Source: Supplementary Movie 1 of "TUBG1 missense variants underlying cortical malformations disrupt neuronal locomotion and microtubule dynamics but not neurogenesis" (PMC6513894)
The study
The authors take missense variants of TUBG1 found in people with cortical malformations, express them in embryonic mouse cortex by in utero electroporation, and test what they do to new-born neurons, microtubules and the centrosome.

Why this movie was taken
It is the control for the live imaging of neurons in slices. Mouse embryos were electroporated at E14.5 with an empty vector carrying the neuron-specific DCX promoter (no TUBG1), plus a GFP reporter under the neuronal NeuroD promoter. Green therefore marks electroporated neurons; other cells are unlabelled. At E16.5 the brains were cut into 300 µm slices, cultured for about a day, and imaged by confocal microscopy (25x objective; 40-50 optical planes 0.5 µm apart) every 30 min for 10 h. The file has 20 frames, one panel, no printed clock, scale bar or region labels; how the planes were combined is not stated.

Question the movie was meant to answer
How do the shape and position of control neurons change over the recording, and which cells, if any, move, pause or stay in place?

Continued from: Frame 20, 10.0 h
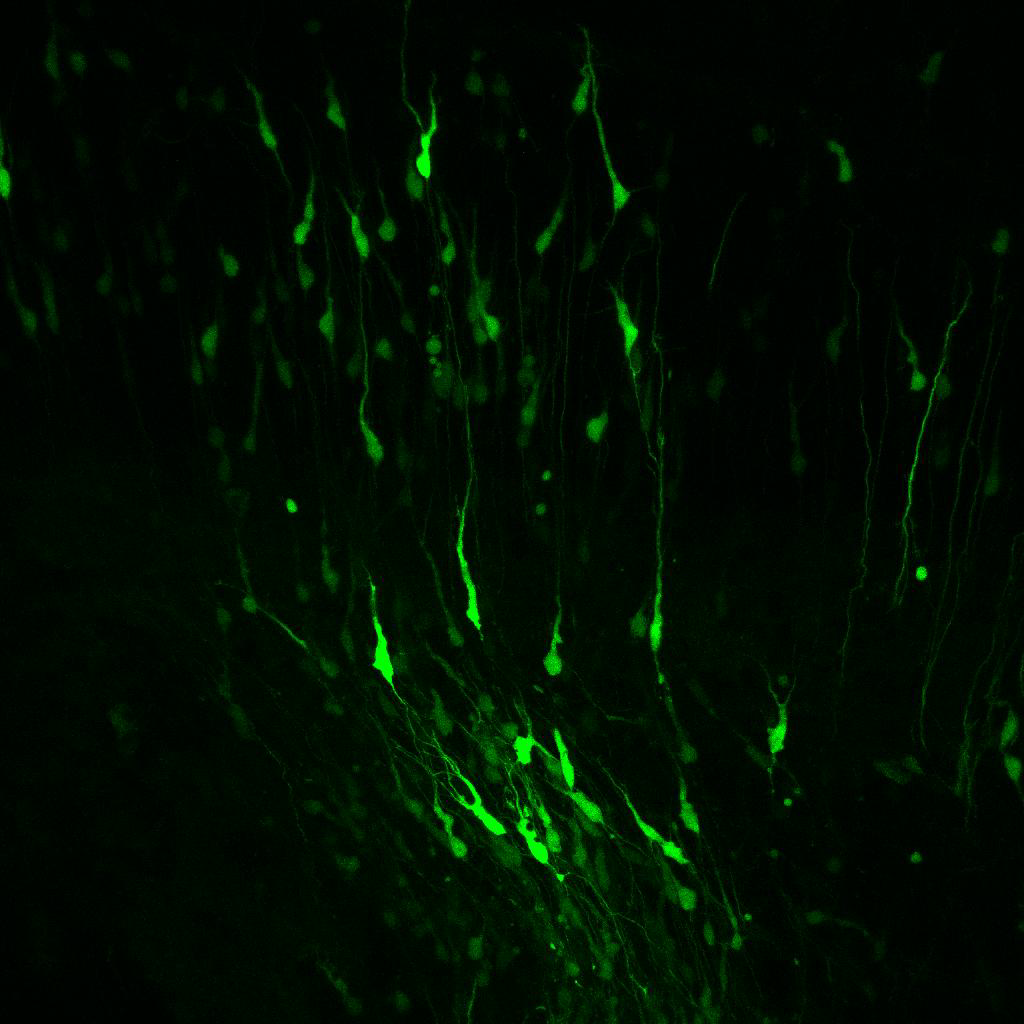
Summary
New-born projection neurons reach the cortical plate by coordinating two partly independent operations: a process explores and becomes favoured as the leading one, then the cell body follows into it. In other work, a dilation forms in the proximal leading process, and dynein on microtubules and actomyosin then move the nucleus into it [PMC5532600]; here only cell shape reports this.

By depth, the neurons behaved differently. In the probable cortical plate, the most active bipolar neurons climbed about two to four soma lengths over 10 h, including a forked one whose soma reached its branch point by about 8.9 h with both branches still present. Others barely moved. At the top of the probable intermediate zone, one neuron held a dilation for hours before its soma entered it by 4.7 h, paused, then moved again after 8.4 h. In the crowded deep zone, neurons swapped processes, as multipolar cells are known to do [PMC4231986], but some travelled early: one passed its cell body beyond a pair of round bodies by 3.2 h and another jumped by then. Several more translocated after 5.3 h, one at 10.0 h, while the brightest advanced by 7.4 h and resumed branching.

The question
The movie answers this partly. Control neurons move asynchronously. Some upper neurons gained ground in nearly every interval, but others paused and then moved: one held for 2.6 h and shifted a soma length by 3.2 h, one barely moved before 4.7 h, and one kept a rounded soma behind a dilation for about 6 h before entering it by 6.8 h. Another advanced by 3.2 h, then stayed with a shortened leading process. Deep neurons show equally clear pauses and jumps (2.6–3.2, 4.2–4.7, 8.4–10.0 h). At least one bipolar soma stayed fixed throughout, as did the round bodies, give or take small tissue shifts. Thirty-minute sampling, overlapping cells, no scale and no region labels prevent reliable speeds, pause lengths, or separating pausing from settled neurons.

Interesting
1. The forked upper neuron's branch point stays within about half a soma length of its place in the tissue while its soma climbs to it. The ascending branch thickens and the side branch stays thin, yet both remain at 10.0 h. The fork may be an adhesion site. I am confident of the movement, not the cause, and the final choice of branch was not recorded. Longer imaging with centrosomes, microtubule tips and radial fibres labelled, or perturbing N-cadherin, would test it.

2. One deep neuron moves its soma into a curved leading process by about 7 h, then loses that process and remains multi-branched at 10.0 h. Polarity may be reversible after translocation. Confidence is moderate because neighbours overlap. Sparse labelling with faster 3D imaging and a centrosome marker would help.

3. One bipolar neuron withdraws the tip of its leading process by 1.6 h, regrows it, forks it by 7.9 h and thickens it, yet its soma stays put for 10 h. Nuclear movement may be gated separately from growth, or the pause may simply be long. I am confident of the stall in this cell. Longer imaging, or locally activating myosin behind the nucleus, would distinguish these.

